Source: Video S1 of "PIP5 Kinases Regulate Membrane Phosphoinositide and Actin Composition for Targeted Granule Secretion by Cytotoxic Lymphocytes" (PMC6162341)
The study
The authors film mouse OT-I cytotoxic T lymphocytes (CTLs) contacting target cells, using live probes for membrane lipids, related enzymes and actin, to study the plasma membrane at the contact site (the immune synapse).

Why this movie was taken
To follow early T cell receptor signalling. Red is Lifeact-mApple (F-actin). Green is PLCγ1-EGFP, an enzyme that cleaves PI(4,5)P2 into diacylglycerol (DAG), in A; in B it is EGFP-PKCγ-C1, a probe for plasma membrane and nuclear DAG. Blue is the peptide-pulsed EL4 target (farnesyl-TagBFP2). Panels: merge, green, red. Spinning-disc microscopy at 37°C, with z stacks about every 12 s. Printed clock in min:s (zero is given as first contact); it probably restarts for B. Scale bar 3 µm.

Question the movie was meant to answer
Does the distribution of PLCγ1, of DAG and of F-actin in the CTL change after it meets a target, and if so where and when?

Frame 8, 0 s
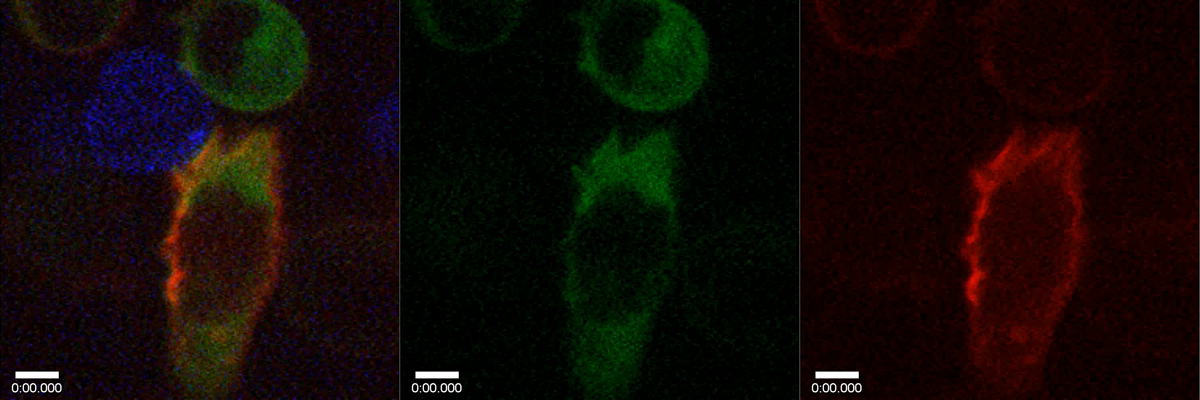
A cytotoxic T lymphocyte (CTL) is meeting the tumour cell it may kill, and its early T cell receptor signalling has not yet visibly reorganised PLCγ1. In T cells generally, peptide–MHC on the target engages the receptor, and the kinases Lck and ZAP-70 lead to assembly of the LAT scaffold, which draws PLCγ1 from the cytosol to the membrane. There it cleaves PI(4,5)P2 into DAG, which recruits PKCs and guides the centrosome, and IP3, which releases calcium. F-actin first spreads the contact, then thins at its centre, where lytic granules are secreted. The experiment asks where and when PLCγ1 moves relative to actin.

The elongated CTL has just touched the peptide-pulsed EL4 cell with one flank of its jagged front. PLCγ1-EGFP fills the cytoplasm ahead of and behind a largely excluded nucleus, with no distinct band at the contact; its strength at the front probably reflects cytoplasmic volume there. Lifeact marks F-actin in the cortex and pointed frontal protrusions, including the flank against the target, but is strongest along the same side farther back, away from the contact. This polarity looks like that of a crawling cell, so actin is not yet focused on a synapse. A rounder PLCγ1-expressing cell, with little Lifeact, also abuts the target.

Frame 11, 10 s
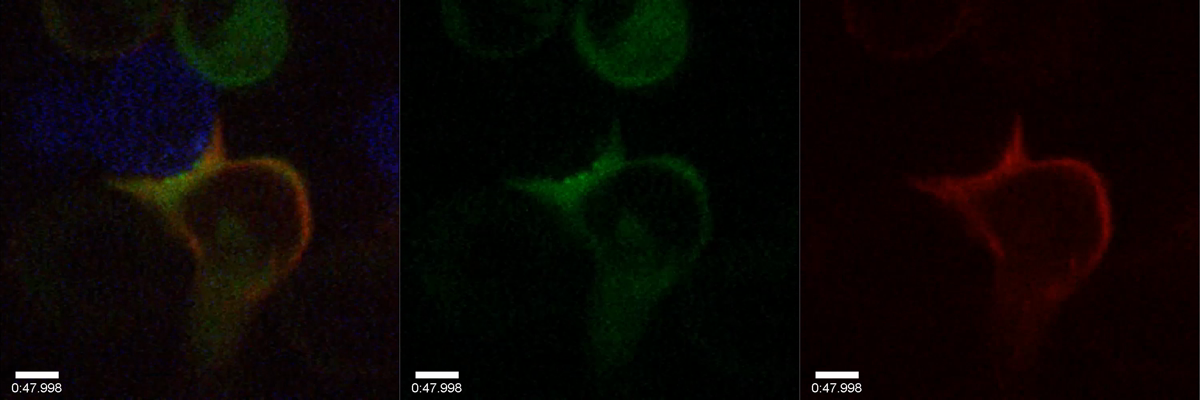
Early T cell receptor signalling is now becoming visible: PLCγ1 is gathering at the membrane facing the target as the CTL changes from crawling to gripping. At 24 s on the clock, the cell had extended a thin protrusion beneath the target, but much of its PLCγ1 still lay in a frontal cytoplasmic pocket away from the contact. By 48 s that pocket is gone, and PLCγ1 forms an uneven, dotted band against the target. The dots probably reflect recruitment to LAT-containing signalling clusters, where PI(4,5)P2 cleavage could begin; the broader signal behind them may be cytoplasm squeezed into the wedge beside the nucleus.

F-actin-rich protrusions now embrace the target from both ends of the contact, widening the area for receptor engagement. Lifeact still lines the contact and is strong along the far cortex, so central actin clearance is not yet clear. In the rounder neighbour, PLCγ1 remains diffuse.

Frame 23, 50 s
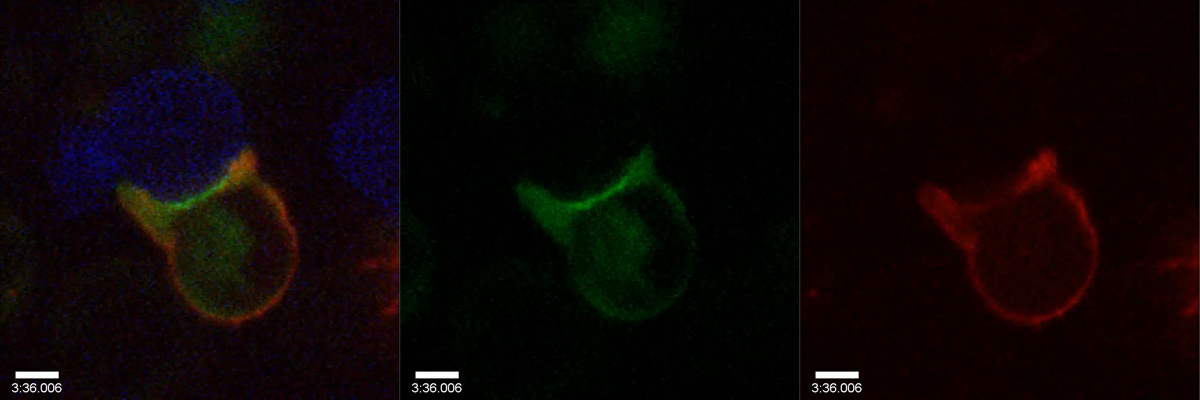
The CTL has built a mature synapse, with PLCγ1 concentrated at its centre and F-actin mostly at its rim. The earlier dots give way to a short streak by 1:36, which lengthens into a thin, continuous band across the central contact by 3:12. This band outshines the thicker, cytoplasm-filled flanks, so it reports membrane recruitment rather than cell volume. It persists at 3:36, suggesting that receptor signalling is sustained, though DAG production is not shown here.

Lifeact is already weak beside the PLCγ1 focus at 1:12 and stays low there, while remaining strong in the two protrusions gripping the target. Central actin depletion thus accompanies PLCγ1 accumulation; PI(4,5)P2 loss could contribute by releasing actin regulators, but this order alone cannot prove it.

Meanwhile the CTL withdraws its tail, largely by 2:00, and rounds up, abandoning crawling. Diffuse PLCγ1 spreads behind the contact, probably as tail cytoplasm flows forward around a displaced nucleus.

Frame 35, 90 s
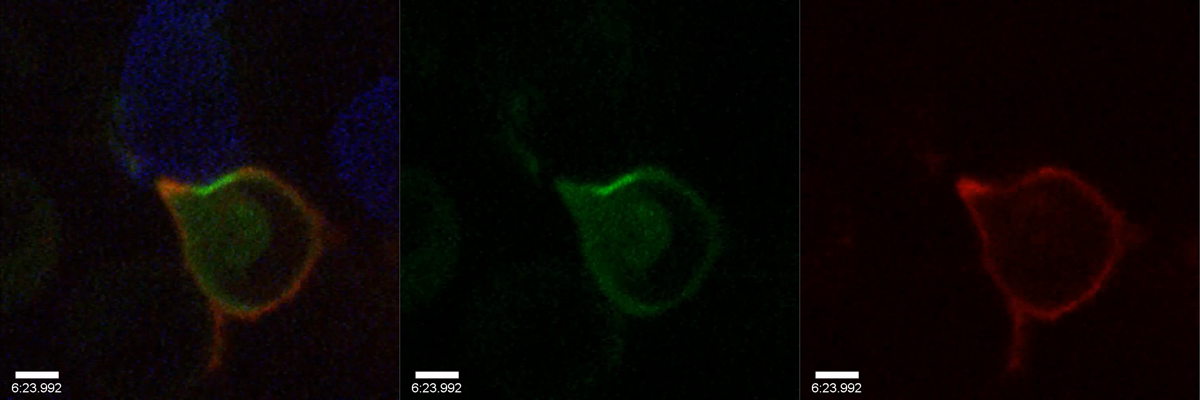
The CTL strengthens its central signalling zone and then keeps it while its grip on the target loosens, so PLCγ1 recruitment does not require the broad actin-rich embrace. PLCγ1 stays in a thin band at the contact from 3:36 to 6:24 and brightens by about two-thirds up to a peak at 5:36, while the cytoplasm behind it hardly changes. This points to more PLCγ1 being drawn to the membrane, probably by a larger number of LAT scaffolds; it remains bright at 6:24. Lifeact at the centre stays at roughly half its level in the flanking protrusions, but from about 4:24 it is no longer clearly below the body cortex, so the centre is only partly cleared even while PLCγ1 recruitment peaks.

Both F-actin-rich protrusions persist until 6:00, but by 6:24 one has collapsed into a smooth cortex, leaving only the other pointed toward the target. The target begins to elongate by 5:36 and its contact narrows; its own movement or changing adhesion could explain this, and neither killing nor granule release is shown. At the opposite pole, the CTL extends a thin Lifeact-positive process from about 6:00, perhaps a retraction fibre or renewed tail as motility returns.

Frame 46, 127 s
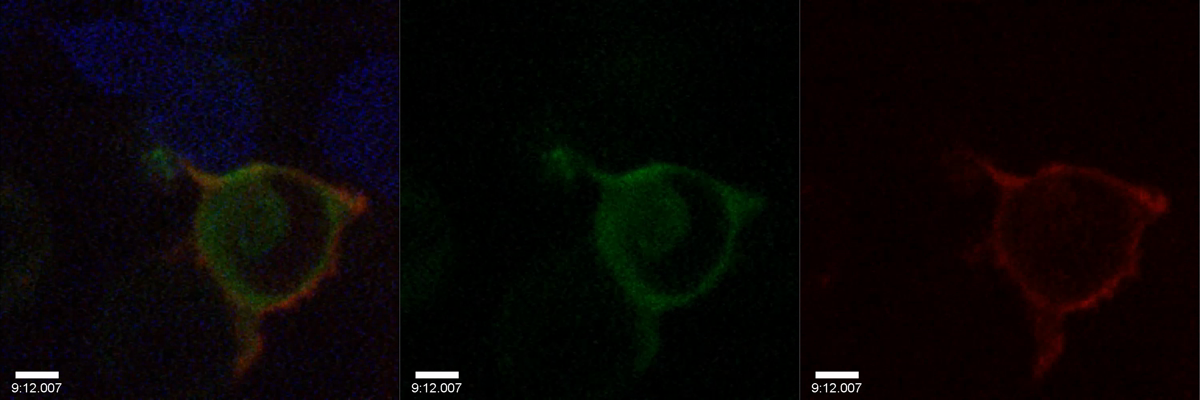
The synapse is winding down: the CTL loses its concentrated PLCγ1 from the contact while remaining beside the target. The band is still bright at 7:12, shortens from about 5 to 3.5 µm by 8:00, then fades until, by 9:12, it is only slightly brighter than the neighbouring cell edge. Because it fades relative to the cytoplasm, bleaching alone is unlikely; fewer LAT scaffolds probably hold PLCγ1 at the membrane, as receptor engagement falls or signalling is switched off. DAG may outlast this loss, but is not reported here.

Lifeact becomes more even across the contact, but mainly because the dense actin in the flanking protrusions thins. At the centre it fluctuates around the level of the body cortex, dipping at 8:24, so actin does not steadily refill as PLCγ1 leaves. The CTL pulls in its remaining gripping protrusion by 8:00, then extends a thinner process toward a small PLCγ1-positive structure beside the target, which may be its own out-of-plane extension or part of another T cell.

Away from the synapse, the CTL builds an actin-rich protrusion from 6:48, and its tail-like process thickens, consistent with renewed exploration. The target bends, but shows no clear sign of death.

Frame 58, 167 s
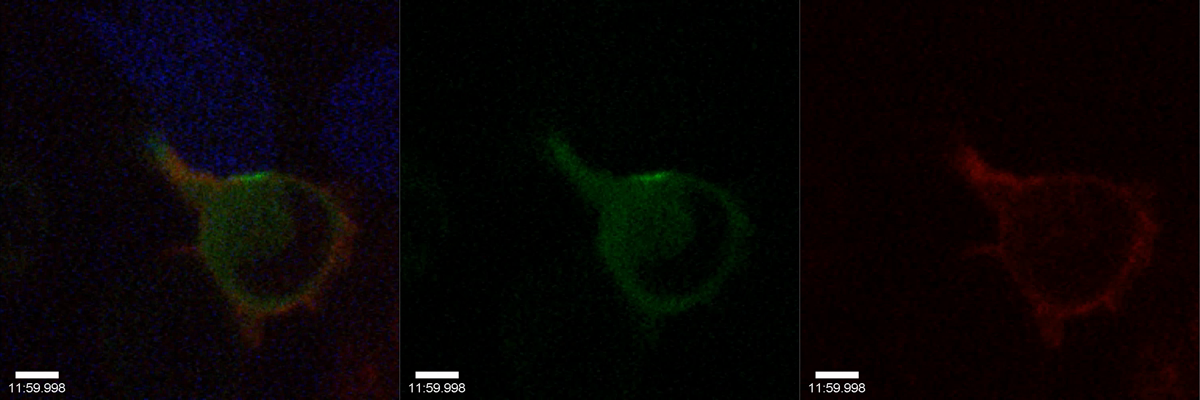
The CTL switches signalling back on at the same target, so the PLCγ1 loss by 9:12 was a lull rather than the end of the synapse that I suggested. PLCγ1 begins to return by 10:00, forms a short, sharp streak at 10:24 and lengthens into a thin band by 11:36, still present at 12:00. It brightens while the cytoplasm does not, which indicates fresh membrane recruitment, probably because new peptide–MHC engagement has rebuilt LAT scaffolds.

F-actin repeats its earlier arrangement on a smaller scale: Lifeact is concentrated on both sides of the PLCγ1 patch at 10:00–10:48 and weak beside it. The peak on one side then flattens, while the process on the other thickens along the target. By 11:36 that process is continuous with the small PLCγ1-positive structure. This could be the CTL's own tip coming into the focal plane, but the structure lay apart from the cell for minutes beforehand, so the process may instead have reached another cell's fragment. The tail-like process retracts meanwhile, so the CTL appears to re-engage rather than leave.

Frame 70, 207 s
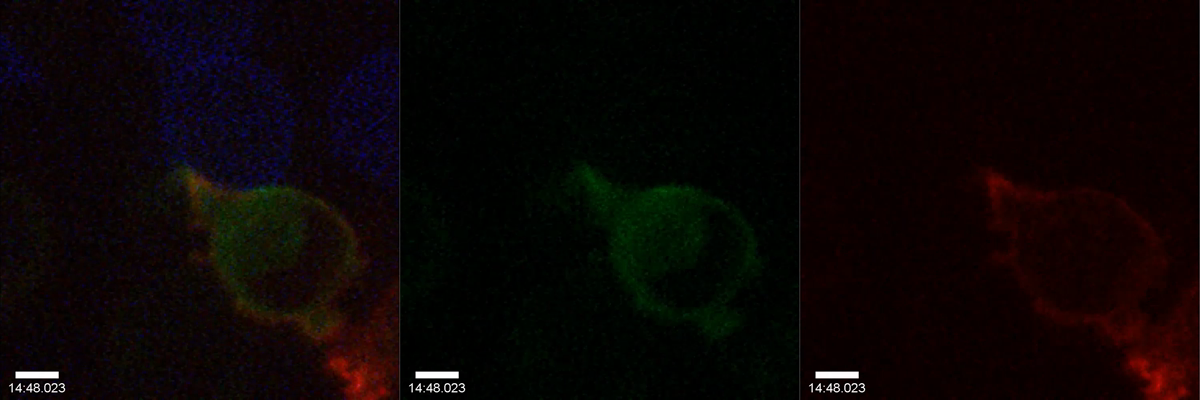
The CTL's second bout of signalling is running down, and it has been weaker and shorter than the first. The PLCγ1 band is strongest at 12:00 and fades steadily from 12:24: by 13:12 its contrast with the adjoining cytoplasm has halved, and by 14:48 only a short, faint trace remains. The cytoplasm dims by about a tenth over this time, probably from bleaching, which is far too little to explain the loss, so PLCγ1 is probably leaving LAT scaffolds as receptor engagement falls. Lifeact stays low beside the band, below the body cortex and without clear recovery, so PLCγ1 loss need not be matched by immediate actin refilling.

The CTL shortens its gripping process into a stubby, actin-rich tip that still touches the target, while the target rounds up without clear signs of death. At the opposite pole, the old tail-like process is resorbed, and a different small protrusion swells with PLCγ1-containing cytoplasm by 14:48. It meets an arriving cell with strong Lifeact but little PLCγ1-EGFP, probably another CTL, and shows no PLCγ1 band there, so this contact has not visibly triggered signalling.

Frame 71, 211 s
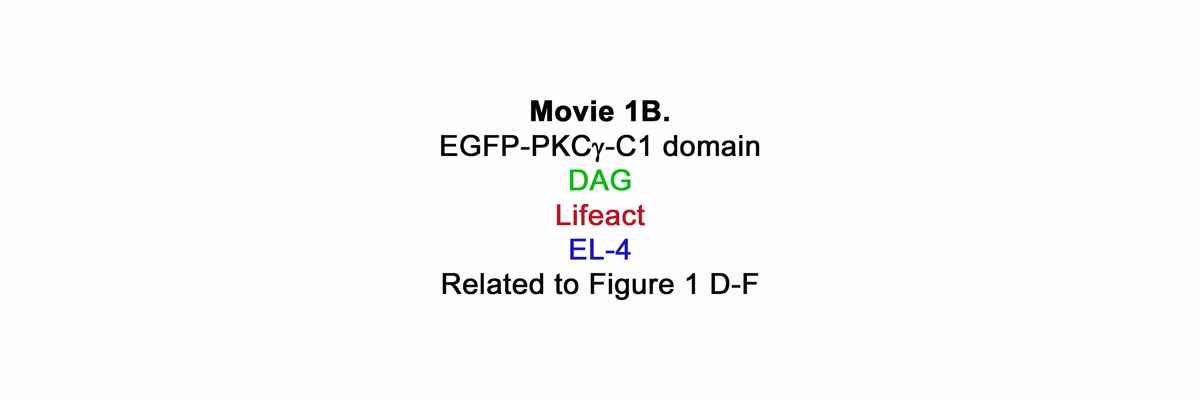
The first CTL's record ends here with its second PLCγ1 band nearly gone. No cell is visible at this moment, because a title card introduces part B, so whether that CTL signalled again, left or killed its target remains unknown.

Part B turns from the enzyme to its product. PLCγ1 at the membrane shows recruitment but not activity, which in T cells also requires its phosphorylation, largely by Itk. The PKCγ-C1 probe binds DAG itself, whose local level reflects production by PLCγ1, removal by DAG kinases (which convert it to phosphatidic acid) and diffusion within the membrane. If the recruited PLCγ1 is active, DAG should rise at the contact, perhaps spreading beyond the narrow PLCγ1 band or outlasting it. This will be a different CTL–target pair, so Lifeact and the restarted clock can align the stages only approximately.

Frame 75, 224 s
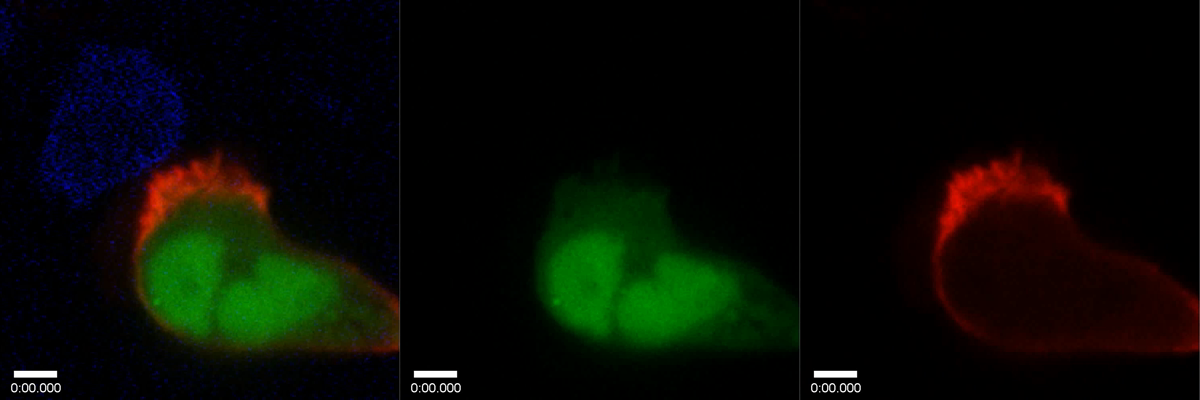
A new CTL is touching its target with its crawling front, and no DAG has yet visibly accumulated at the contact, so this gives the baseline before receptor-driven PLCγ1 activity. The PKCγ-C1 probe is mostly in the lobed, deeply cleft nucleus. It is much weaker in the cytoplasm ahead of the nucleus and forms no line at the plasma membrane, either against the target or elsewhere. The nuclear signal may reflect binding to nuclear DAG, but a small probe can also be retained there for other reasons. Either way, it forms a reserve that could redistribute if DAG rises at the synapse.

Lifeact marks a thick, ruffled F-actin front, a thin cortex around the body and an extended tail, a strongly polarised crawling shape. Only one flank of that front meets the EL4 cell, and actin there is still dense. The CTL therefore appears to be at the same stage as the first one at its zero time, before central actin clearance.

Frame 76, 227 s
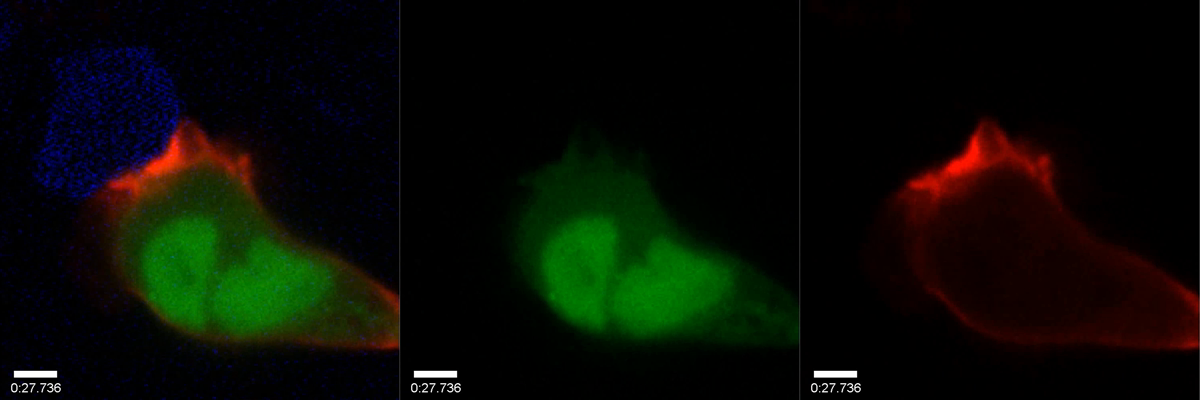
The CTL is converting its crawling front into a broad, actin-rich attachment, but DAG has not yet visibly risen at the synapse. Within about 28 s on the clock, the front has swung and flattened against the EL4 cell. Lifeact has condensed from loose ruffles into a dense band along the contact, brightest within it, while the ruffles facing away have shrunk. F-actin-rich tips extend at both ends, one rising as a pointed protrusion along the target's side. This is the spreading phase, probably driven by Arp2/3-dependent branching, which enlarges the area where receptors can meet peptide–MHC; central actin has not cleared.

PKCγ-C1 forms no line at the contact. Its weak signal simply fills the reshaped cytoplasm and protrusions, while the nuclear pool remains strong. The first CTL likewise showed no clear PLCγ1 band at 24 s, so the absence of DAG here is compatible with PLCγ1 not yet being recruited or active. The tail persists, so the cell is still polarised for crawling.

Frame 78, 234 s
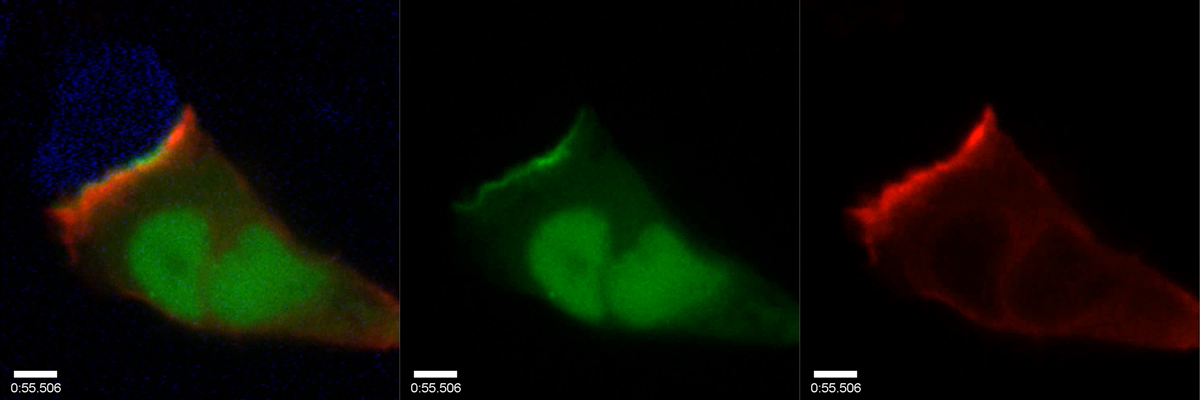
The CTL has switched on DAG production at the synapse while F-actin is still dense there: between 28 and 56 s on the clock, PKCγ-C1 goes from no detectable line to a sharp one along almost the whole contact, about 11 µm. At its brightest the line is nearly five times the cytoplasm behind it, and it is absent from the rest of the cell surface, so it reports probe binding to local DAG rather than cell volume. It is strongest in the half nearer the pointed tip and weaker toward the other end. PLCγ1 dots appeared in the first CTL by 48 s, so recruitment is probably followed quickly by activity, though these are different cells. DAG looks more continuous than those dots, perhaps because it diffuses in the membrane. The nuclear pool is not visibly depleted.

The CTL has also stretched its contact and lost the ruffles facing away from the target. Lifeact has fallen by about a third where it was densest and where DAG is now strongest, but even there it remains roughly four times the body cortex. DAG therefore appears before the synapse has lost its actin, with clearance at most beginning. The tail persists, so signalling precedes rounding.

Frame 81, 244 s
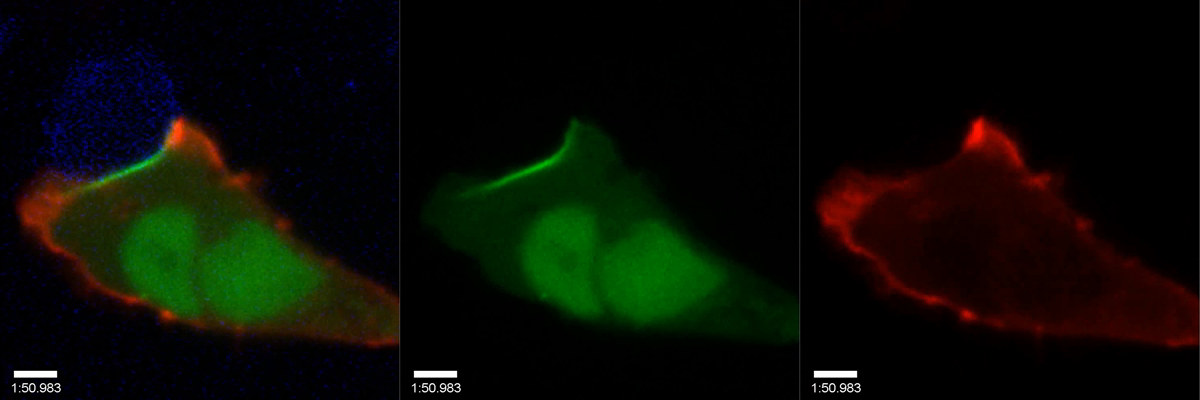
The CTL clears F-actin from the centre of its synapse as DAG reaches its highest level, dividing the contact into a DAG-rich, actin-poor centre and actin-rich ends. Beside the middle of the DAG line, Lifeact falls by about two-thirds between 0:56 and 1:23, and by 1:51 it is no higher than the body cortex. Over the same time PKCγ-C1 brightens, most of all across the middle of the contact, although the nucleus dims slightly. In other CTLs, Lifeact drops below body level about 52 s after contact (PMC4448150), so this cell clears a little later. Dense F-actin remains in the pointed tip on the target's flank and in a broad lamella at the other end.

DAG rose before this clearance, which fits PI(4,5)P2 cleavage releasing actin from the membrane; in other CTLs a PLC inhibitor blocks central actin loss (PMC6470250). Nothing here tests the cause. PKCγ-C1's line straightens as actin leaves, staying jagged at 1:23 only at the end where Lifeact is still thick; ruffling there probably folded the membrane. The line then stops near the lamella's inner edge, but continues, weakening, into the opposite tip, so separation is incomplete.

Lifeact also sharpens along the body cortex, while the tail persists: central clearance does not require the CTL to round up.

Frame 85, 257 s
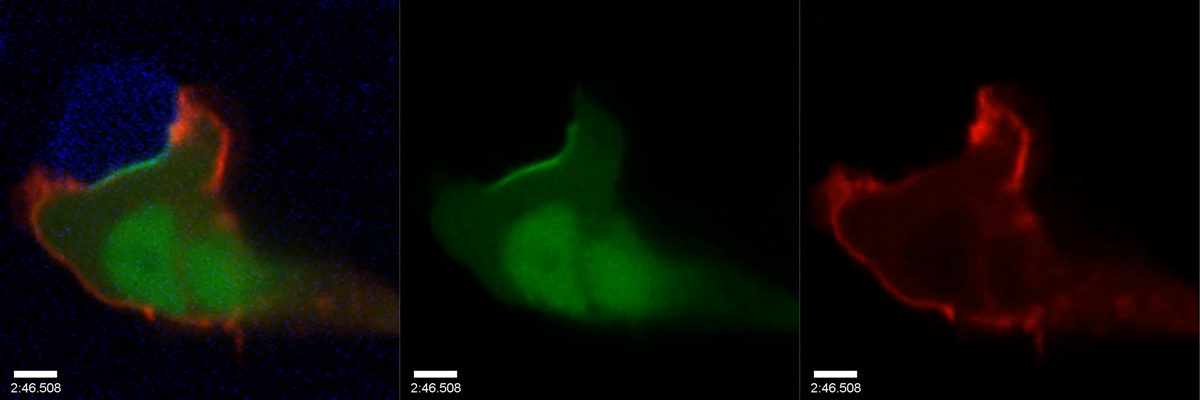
The CTL's DAG signal passes its peak at the actin-poor synapse while the cell extends its grip around the target, so peripheral actin-driven protrusion continues as central signalling begins to weaken. PKCγ-C1 keeps a sharp line along the contact from 1:51 to 2:46, but by 2:19 the line has lost about a quarter of its brightness. The nucleus dims by only about 6% and the cytoplasm not at all, so bleaching explains little of this, and DAG is probably being removed faster than it is made.

The line bends up the target's flank to the actin-rich patch but fades beyond it, and it shortens overall, chiefly at the lamella end. DAG is therefore becoming more confined to the actin-poor zone. In other T cells, DAG kinase α overlaps the actin ring around the DAG-rich centre and confines DAG there (PMC5126041), which could produce this border.

By 2:19, the pointed tip has grown into a broad column with dense F-actin along both sides, while the opposite lamella has narrowed. Lifeact stays low along most of the contact. The nucleus shifts slightly toward the contact and the body's outer side caves in below the column, suggesting that rounding may be starting. The tail blurs and loses its sharp cortex, but it may be leaving the focal plane rather than retracting.

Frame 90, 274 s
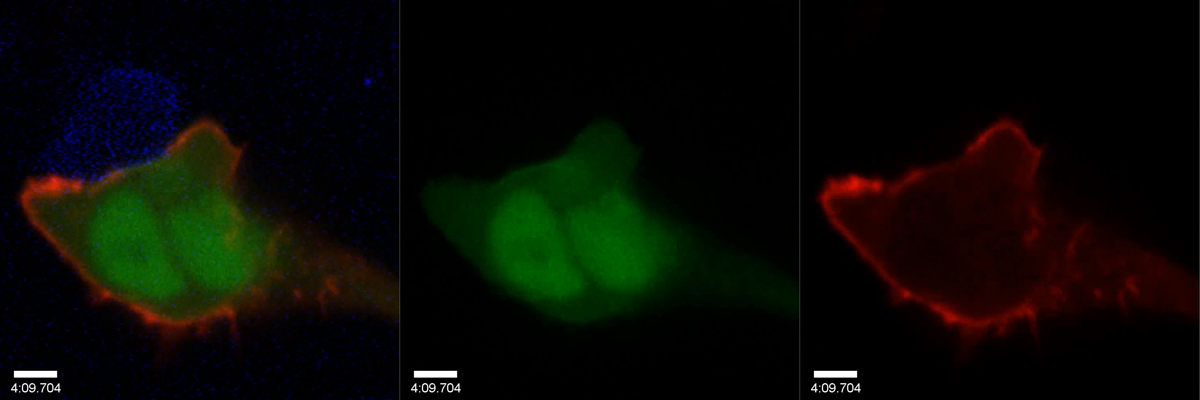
The CTL shuts down most of its synaptic DAG signal while still attached to the target. PKCγ-C1's excess over the cytoplasm falls by about four-fifths between 2:46 and 3:14 on the clock. A faint thin line remains along the actin-poor contact at 3:41 and is barely detectable by 4:10. The nucleus stays bright and the body cortex stays sharp as the line drops, so bleaching and focus are unlikely explanations. DAG kinases may now be removing DAG faster than PLCγ1 makes it, because PLCγ1 activity has fallen or PI(4,5)P2 has run low. The first CTL held its PLCγ1 band well past this time, so recruitment may outlast net DAG accumulation, the reverse of what I suggested earlier, though these are different cells.

F-actin does not promptly refill the synapse: Lifeact stays weak over much of the contact, with only a thin line returning near the lamella. The column shortens into a blunt bulge and its dense actin thins, so the grip relaxes at that end.

The nucleus moves closer to the contact. A diffuse PKCγ-C1-positive patch appears in its cleft by 3:41 and lies between nucleus and contact at 4:10; it is probably a nuclear lobe partly out of focus, or internal membranes gathering behind the synapse. The tail persists with Lifeact-rich folds, so the CTL has not rounded up.

